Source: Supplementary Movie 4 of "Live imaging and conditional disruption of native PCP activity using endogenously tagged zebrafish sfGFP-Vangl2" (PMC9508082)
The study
The authors use CRISPR/Cas9 to tag the zebrafish planar cell polarity protein Vangl2 with superfolder GFP at its own gene, then follow and manipulate the tagged protein in living embryos.

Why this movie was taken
To follow the endogenous protein in individual neuroepithelial cells of the developing spinal cord over the course of cell division. vangl2-sfGFP donor cells were transplanted into wild-type hosts, so only donor cells carry the label and the surrounding host cells are dark. Greyscale is sfGFP-Vangl2. Two recordings are shown: left, 12-somite stage; right, 11-somite stage. Top row: maximum intensity projection (17 µm left, 10 µm right); bottom row: a single confocal plane of the same recording. Dorsal plane, anterior to the left. Each recording has its own clock (h:min:s), running from 0 to about 17 min on the left and 19 min on the right. Scale bars 5 µm. Coloured arrowheads were added by the authors.

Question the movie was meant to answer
Where is Vangl2 in these cells, and does its distribution change as cells divide?

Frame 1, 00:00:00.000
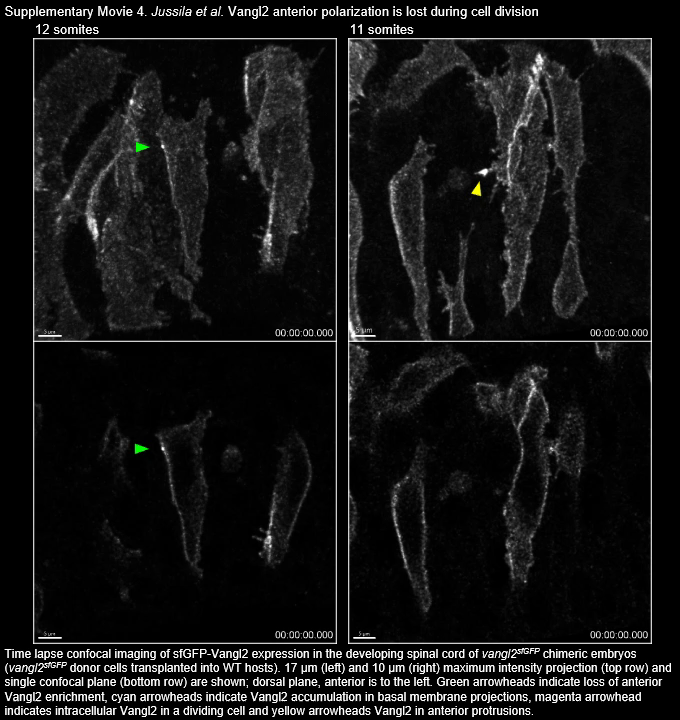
These are neuroepithelial cells of the forming spinal cord, long cells stretched between the midline and the basal edge of the neural tissue. Vangl2 is a four-pass membrane protein of the planar cell polarity pathway. In other vertebrate tissues it gathers with Prickle on one face of a cell, opposite Frizzled and Dishevelled on the adjoining face of the neighbour, with Celsr bridging the two, so that each cell gains a sense of anterior and posterior. Earlier zebrafish work showed that neural progenitors lose this polarity when they divide and need Vangl2 to re-establish it and rejoin the epithelium. Here, the tagged native protein tests what happens to Vangl2 itself during division. Because host neighbours are dark, a donor cell's anterior membrane can be told apart from the posterior membrane of the cell ahead.

At the start, the clearest donor cells are elongated, and none is obviously rounded for mitosis. Vangl2 is already polarized: in the single planes it lines the anterior edge of several cells more strongly than the posterior edge, including a bright punctum in the green-marked cell. It also concentrates in a short anterior protrusion (yellow) and around fine projections near one cell's tip. Weaker signal covers the remaining membrane, so this is enrichment rather than exclusive localization. Where donor cells touch or overlap, brightness may combine two membranes.

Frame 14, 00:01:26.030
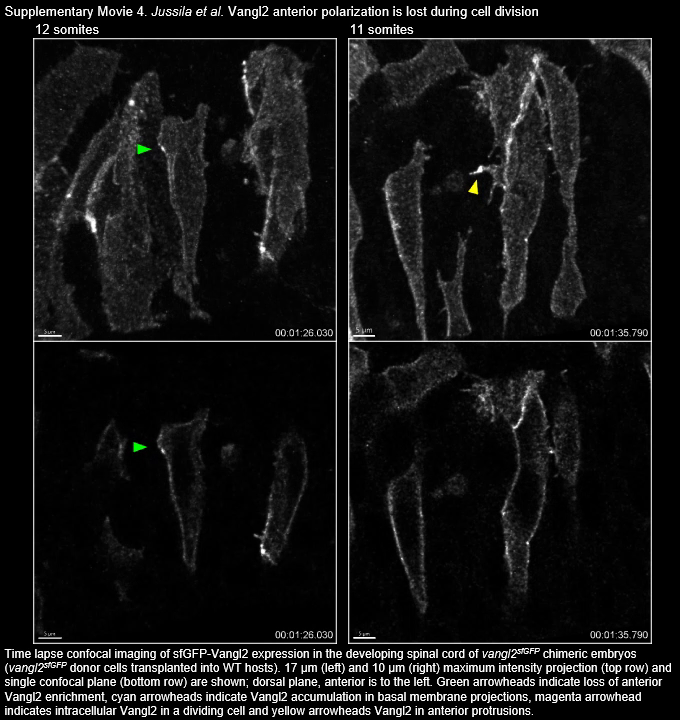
The neuroepithelial cells are remodelling their surfaces while still elongated, and Vangl2 keeps its anterior bias. In the marked cell at 12 somites, the bright anterior patch persists near the shoulder, and the line of Vangl2 below it is still about twice as bright as the posterior edge in the single plane, much as at the start. The cell edge there has changed shape without the enrichment moving or fading, so Vangl2 is probably held at the anterior face rather than simply following the contour. The cell has not rounded.

In the neighbour behind it, Vangl2 that lined the lower anterior edge is now concentrated in a compact spot near the tip, close to its fine projections. At 11 somites, the Vangl2-rich anterior protrusion has extended a thin process while staying bright, whereas a small nearby cell has lost most of its dimmer side projections. Retention through this shape change suggests selective recruitment or stabilization in that protrusion, probably tied to local actin remodelling, although folded membrane could add brightness.

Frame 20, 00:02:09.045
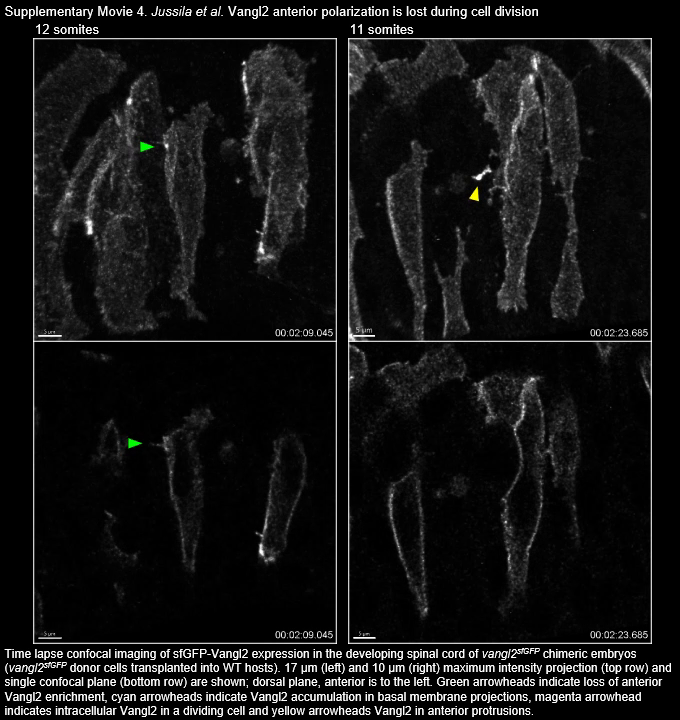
The neuroepithelial cells keep remodelling their edges, and Vangl2 follows only some of the new membrane. At 11 somites, the central cell replaces its tapering end with a broad, frilled foot, probably through actin-driven spreading; this appears as a single step between scans, so its speed is unresolved. Vangl2 in the foot stays about as dim as on the rest of the cell, while the anterior protrusion condenses into an intensely bright rod whose link to the cell is now barely visible. This favours local Vangl2 recruitment or retention there over simple membrane folding.

At 12 somites, the marked cell's anterior patch shrinks to a spot at the base of a fine anterior projection. Vangl2 still lines the edge below, so enrichment may be weakening at the shoulder but is not lost, and the cell remains elongated. In its posterior neighbour, Vangl2 again lines the lower anterior edge, so the earlier concentration at the tip was not a lasting redistribution.

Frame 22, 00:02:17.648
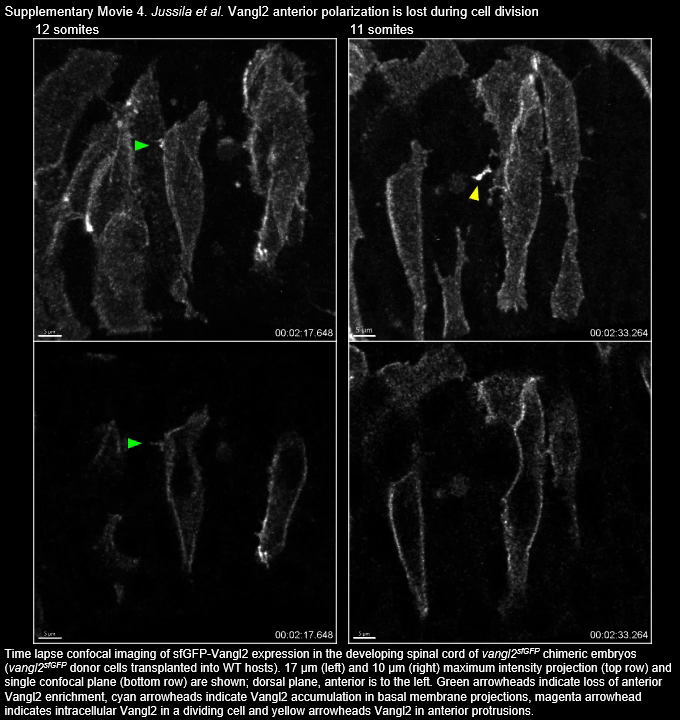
The marked neuroepithelial cell at 12 somites is redistributing its volume. Its middle bulges while its tapering, probably basal, process thins to a narrow stalk ending in a small swelling, and in the single plane the unlabelled interior, probably nucleus and cytoplasm, looks wider. This would fit early gathering of the cell body before mitotic rounding, but the cell is still elongated and no division stage can be identified. The main change in Vangl2 is local: the cluster at the base of the fine anterior projection is smaller and much dimmer. The edge below still carries about 1.6 times as much Vangl2 as the posterior edge, down from about 2; changes of that size also occur from scan to scan in a cell that isn't rounding, so a lasting loss along the whole face is not yet shown.

In the posterior neighbour, Vangl2 still marks the anterior edge, but the bright material near the tip has split into several spots, so these local clusters rearrange without polarity being lost.

The 11-somite cells look unchanged, probably because no new scan is shown, so this says little about their stability.

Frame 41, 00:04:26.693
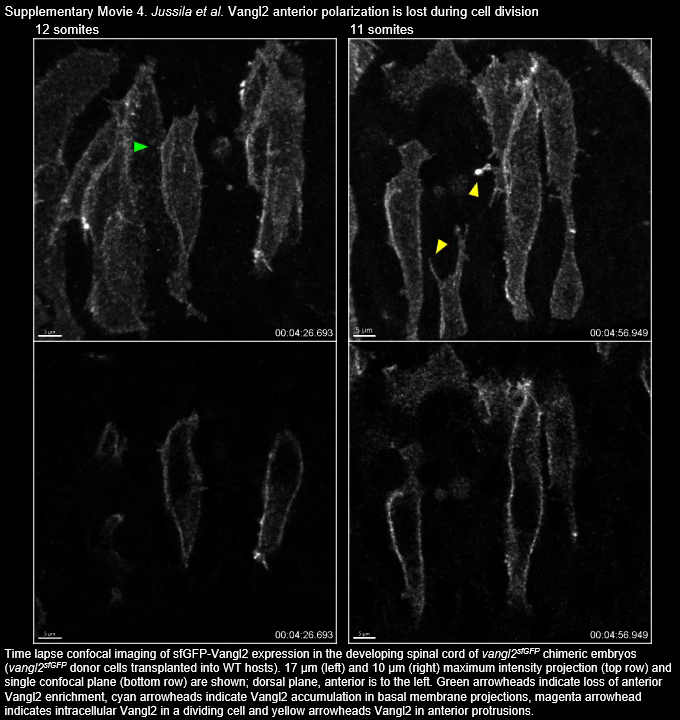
The marked neuroepithelial cell at 12 somites loses its concentrated shoulder pool of Vangl2 before it rounds, but not the anterior line. First its fine anterior projection disappears, leaving a spot on the shoulder, then by 3:44 that spot is gone too. In the single plane the anterior edge below remains about one and a half times as bright as the posterior edge. The cell meanwhile shortens at its upper end and its shoulder smooths, so gathering of the body has begun. Loss of the projection and of the cluster may be linked, through endocytosis or dispersal along the membrane; the movie cannot separate these. Its posterior neighbour keeps anterior Vangl2, although its tip cluster has dimmed, so the loss is not tissue-wide.

At 11 somites, the Vangl2-rich protrusion shortens into a bright knob on a short stalk, and the small forked cell retains a curved, much dimmer anterior process. Protrusions therefore differ in how strongly they concentrate Vangl2. The central cell's frilled foot narrows, with Vangl2 brightening on its anterior side, and the posterior cell gains a bright spot in the thin neck above its swollen, probably basal, end. Neither cell has rounded.

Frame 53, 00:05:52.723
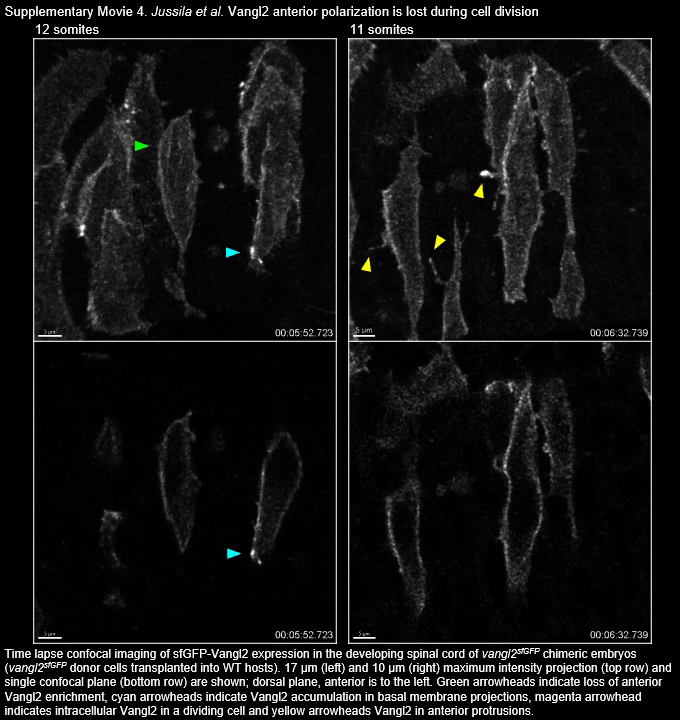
The marked neuroepithelial cell at 12 somites is gathering its body, probably ahead of mitotic rounding. It becomes a smoother, shorter spindle as its basal process thins to a thread with a small swelling. Its anterior cluster does not return, but a continuous anterior line remains clearly brighter than the posterior edge in the single plane, by about 1.6 to 1.8 times. So the concentrated cluster and the broader anterior bias are lost separately: the first is gone while the second still holds.

Its still-elongated posterior neighbour instead compacts Vangl2 into a bright spot at its anterior basal corner (cyan) as the fine projections there shorten. That suggests local capture or clustering, perhaps helped by membrane folding, and repeats the earlier coming and going of this pool.

At 11 somites, the most anterior cell extends a thin, dim anterior process, and the forked cell's anterior process lengthens and carries Vangl2 toward its tip, while the bright knob persists. Anterior protrusions therefore share Vangl2 but hold different amounts. The central cell's middle widens as its basal foot retracts, possibly from nuclear movement or early rounding. The posterior cell's neck spot dims and shrinks but stays in place.

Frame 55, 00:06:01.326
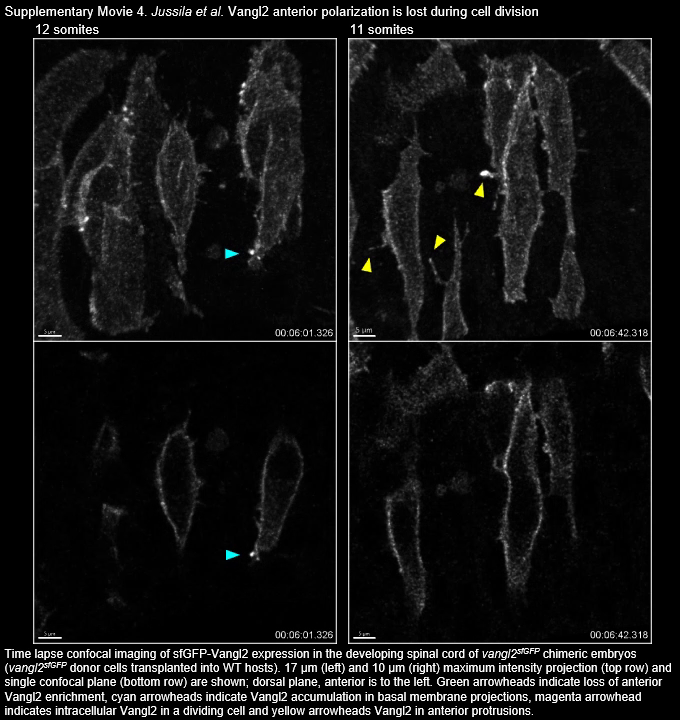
The marked neuroepithelial cell at 12 somites continues to draw its body together, and its anterior bias in Vangl2 begins to fall as it does so. The end opposite its basal process pulls back, leaving fine filaments that could be retraction fibres, and in one step between scans the body shortens from about 28 to 24 µm. In the single plane it is a fuller oval around a wider unlabelled interior. The anterior edge is still about 1.4 times as bright as the posterior edge. The narrowing comes mainly from the posterior edge getting brighter rather than the anterior edge dimming, which would fit Vangl2 spreading around the cell, or both edges being crowded and standing steeper as the cell gathers. Short projections stand out on the posterior side, but Vangl2 there is no more than modestly bright, so forming a projection is not enough to concentrate it. The cell keeps its basal process and no division stage is visible.

Its posterior neighbour narrows its anterior basal corner into a small knob, and Vangl2 stays in compact spots there while the anterior line above dims a little. Protein may be moving into the cluster, but a focal shift could also explain this. The 11-somite cells show no visible change, probably because the same scan is repeated.

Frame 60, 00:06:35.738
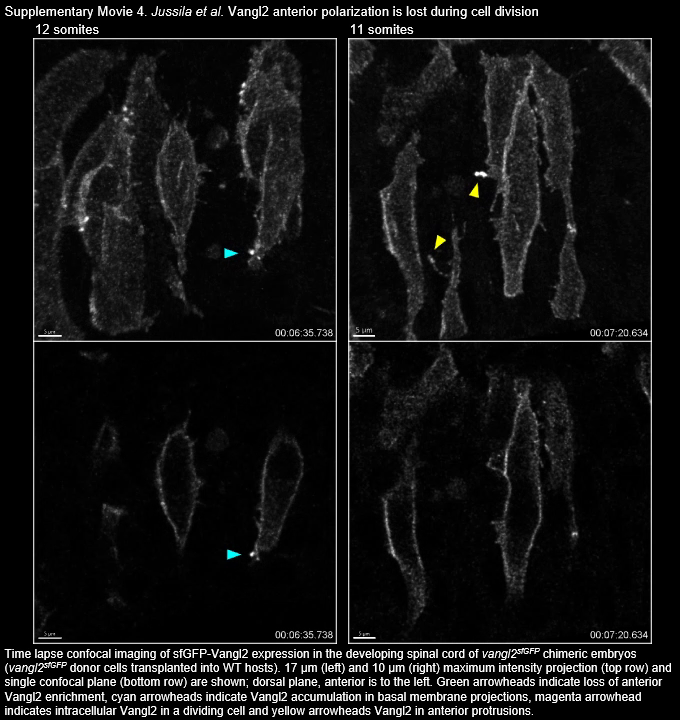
The 11-somite neuroepithelial cells are turning over their protrusions, and Vangl2 persists or re-forms at only some of them. The most anterior cell loses its thin, dim anterior process and the filaments at its upper tip, yet its anterior edge stays nearly twice as bright as the posterior edge in the single plane, so polarity does not depend on keeping that process. The forked cell's anterior process curves and looks beaded, with Vangl2 strongest near its tip, while the bright knob resolves into a doublet, suggesting stable clusters within thin protrusions.

The central cell's frilled basal foot becomes a smooth, narrow end with a modestly brighter rim, and short projections line its anterior flank. This could be early retraction, but the cell is still long and not rounded. The posterior cell's neck spot brightens and enlarges again at the same place, so this is a lasting cluster whose Vangl2 content, or position in the imaged depth, fluctuates.

The 12-somite cells look unchanged, probably because the same scan is repeated.

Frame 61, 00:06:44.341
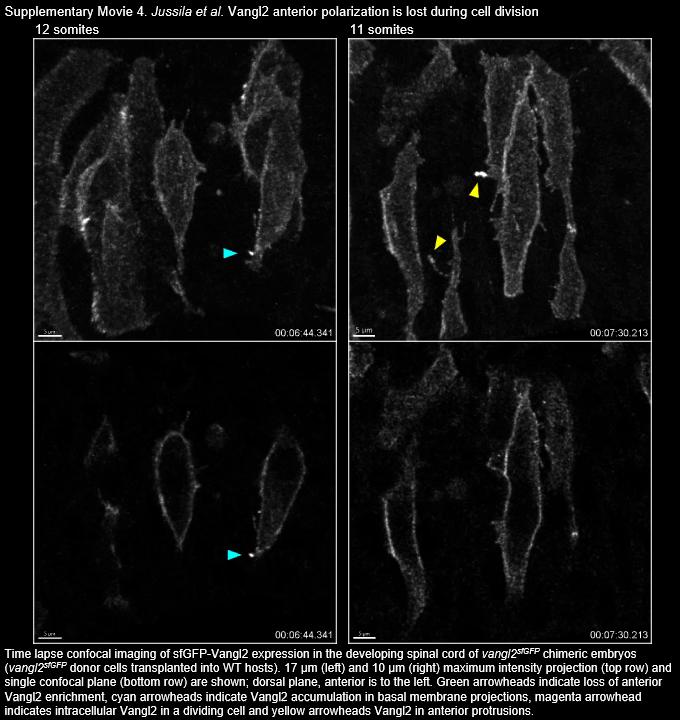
The marked neuroepithelial cell at 12 somites moves further toward rounding, drawing its volume into the upper body while its basal process thins to a thread. In the single plane its upper end is now a smooth dome over a wide unlabelled interior, giving a teardrop outline. Rising cortical tension is a likely cause, as is typical of cells entering mitosis, but the cell is not yet spherical and no division stage can be seen. Vangl2 runs around the whole outline, with only slight excess low on the anterior edge. The posterior projections shorten to a few stubs without gathering Vangl2.

The posterior neighbour keeps one compact Vangl2 spot at its anterior basal corner, with fine projections along the edge above. More anterior donor cells also retain clusters on their anterior edges, so loss of enrichment remains specific to the marked cell.

The 11-somite cells look unchanged, probably because the same scan is repeated.

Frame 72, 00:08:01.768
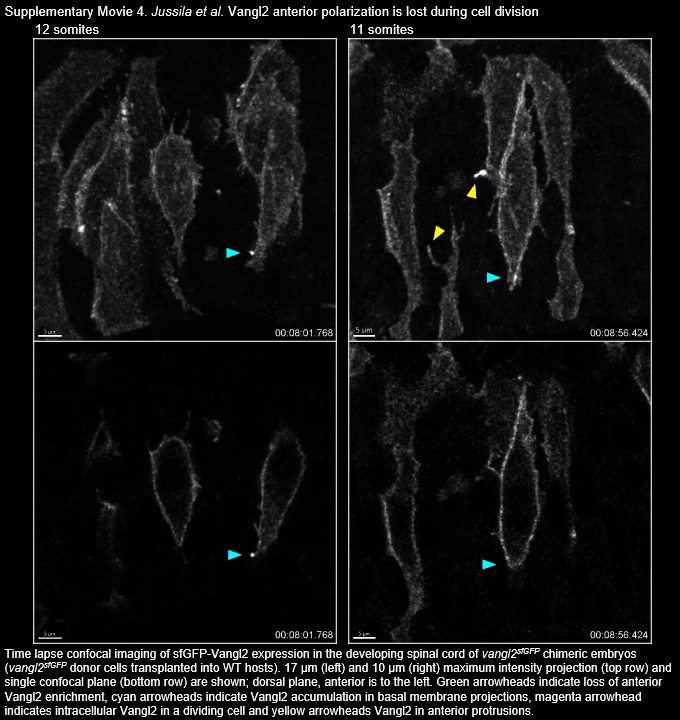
The central neuroepithelial cell at 11 somites is now gathering its body much as the marked 12-somite cell did. In one step between scans, its blunt basal end retracts to a narrow, frilled tip, while in the single plane its lower half swells around a wide unlabelled interior. Vangl2 becomes concentrated at that tip (cyan), but its anterior and posterior edges are similarly bright. Retracting membrane may fold and add brightness, so selective trapping in the basal projections is only one explanation. The body is not spherical and no division stage is visible.

The marked 12-somite cell shortens, and its basal thread fades below the body, either too thin to detect or detached from the swelling. Its smooth dome becomes angular with fine filaments, so rounding is not a steady progression. Vangl2 stays on both edges without regaining a clear anterior excess.

Elsewhere polarity persists: the posterior neighbour at 12 somites keeps its basal spot, the most anterior 11-somite cell keeps a brighter anterior edge, and the bright doublet merges into a bent rod.

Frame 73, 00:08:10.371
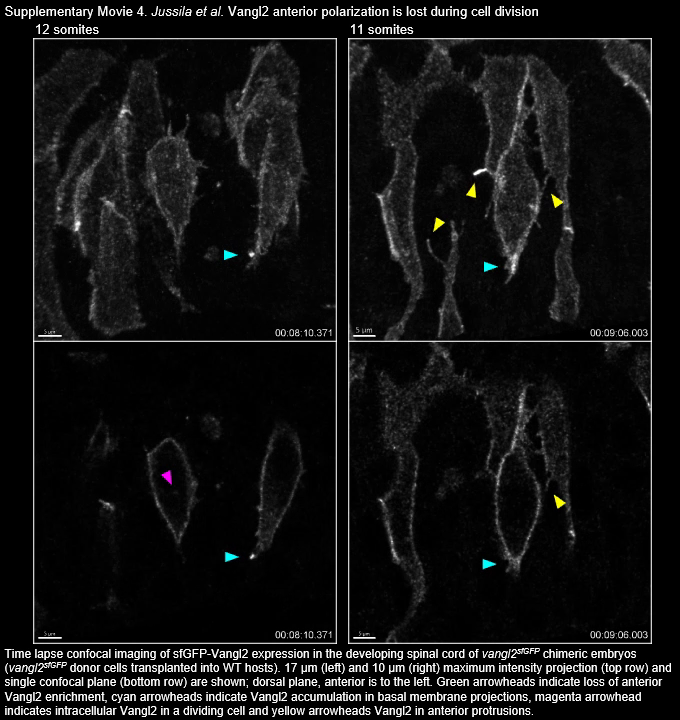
The central neuroepithelial cell at 11 somites continues gathering its body toward mitosis. In the single plane its middle swells into a near-oval with similarly bright anterior and posterior edges, while its basal tip shortens into a tuft where Vangl2 becomes brighter and broader (cyan). Retraction probably crowds membrane there, so this need not mean active recruitment. The cell keeps a narrow upper process, and no division stage is visible.

In the marked 12-somite cell, the authors now point to intracellular Vangl2 (magenta), but the spot is barely above background. Mitotic mouse skin cells internalize Vangl2 with Celsr1, so endocytosis is possible here, yet most signal remains at the surface. Its anterior and posterior edges stay close in brightness. Its basal process tapers to a fainter thread that cannot be followed all the way to the swelling below, so whether that swelling is still joined to it is unresolved.

The posterior 11-somite cell shows a thin, dim anterior process (yellow), while the most anterior cell keeps a strong anterior line. Non-rounding cells thus retain polarity, including the 12-somite posterior neighbour with its basal spot.

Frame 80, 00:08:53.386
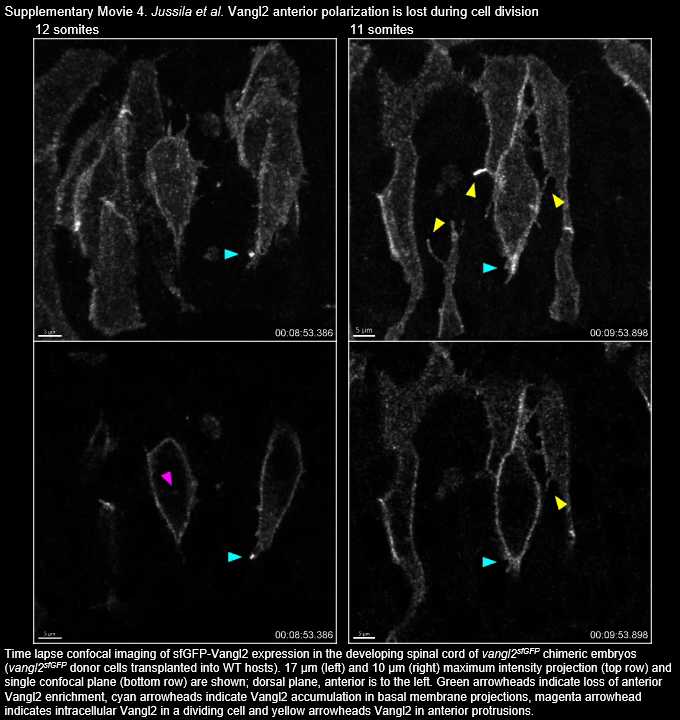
Neither group of neuroepithelial cells shows a visible change over this interval. Even the fine speckle of Vangl2 signal matches in both recordings, so the same scans are probably being repeated while the clocks advance. The stillness therefore doesn't show that the gathering cells have paused, that their membranes are stable, or that Vangl2 has stopped moving.

It also leaves the faint intracellular spot in the marked 12-somite cell unresolved. An endocytic vesicle would be expected to move or change brightness between scans, and without a new scan it can't be told from background.

The contrast already described still holds: the two gathering cells carry Vangl2 at similar levels on their anterior and posterior edges, while the elongated cells beside them keep anterior lines or basal clusters. No division stage can be identified yet.

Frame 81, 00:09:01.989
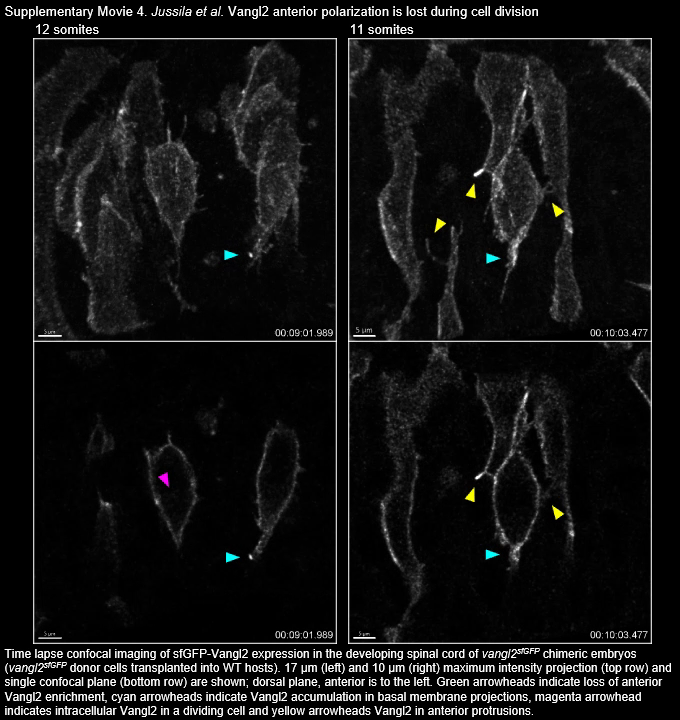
The central neuroepithelial cell at 11 somites keeps rounding up. In one step between scans its body shortens and widens into a fuller oval, while its basal tuft draws out into a narrow stalk trailing a long, thin filament. The filament is probably a retraction fibre, left where membrane still adheres as cortical tension pulls the cell in. Vangl2 is bright in the stalk but dim along the filament, so thin membrane alone does not concentrate it; crowding or selective retention in the stalk could. The anterior and posterior edges of the body remain similarly bright.

The bright rod now lies in the single plane, its short stalk meeting the point where the anterior donor cell touches the central cell, so which cell owns it is uncertain. The posterior cell's anterior process becomes a small loop against the central cell.

At 12 somites, the marked cell keeps a basal thread and fine upper filaments without regaining a clear anterior excess. Its intracellular spot remains unconvincing, while the posterior neighbour retains its basal cluster.

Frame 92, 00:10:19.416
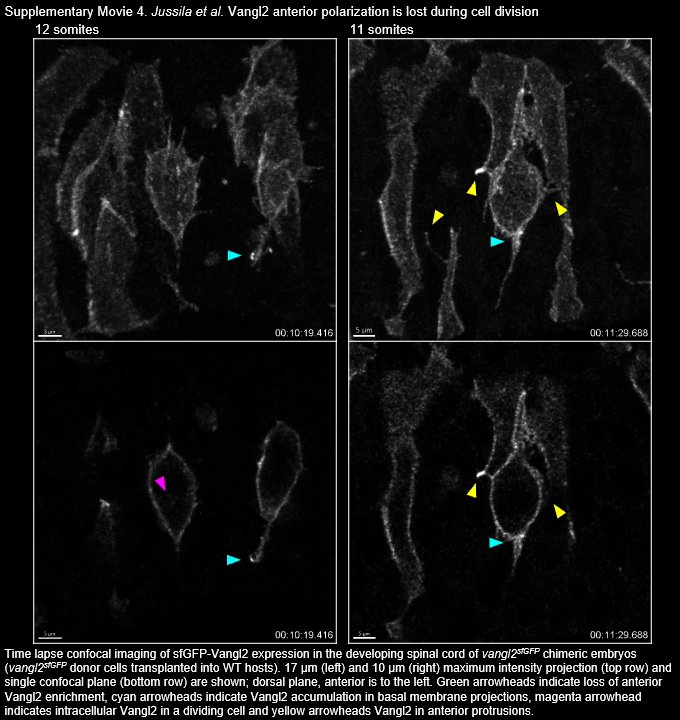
The central neuroepithelial cell at 11 somites fills out further as it gathers toward mitosis, although no division stage can be identified. In one step between scans its body swells into a smooth oval, about 16 by 10 µm in the single plane and so still clearly longer than wide, with similar Vangl2 on its anterior and posterior edges. Its basal stalk shortens but stays tethered by a long, dim filament, and Vangl2 remains brightest where the stalk joins the body, favouring retention or membrane crowding there. Its upper process becomes a gapped web against its neighbours, perhaps as membrane pulls away while some contacts hold. The bright rod persists through this shape change.

At 12 somites, the marked cell broadens and bristles with short filaments, probably retraction fibres, without regaining clear anterior enrichment; its intracellular spot remains unconvincing.

Its posterior neighbour now also gathers into an oval above a narrow stalk. Its basal spot becomes a small hook, while its anterior edge, with brighter patches, stays well above the posterior edge, so basal accumulation and anterior enrichment can coexist as a cell changes shape.

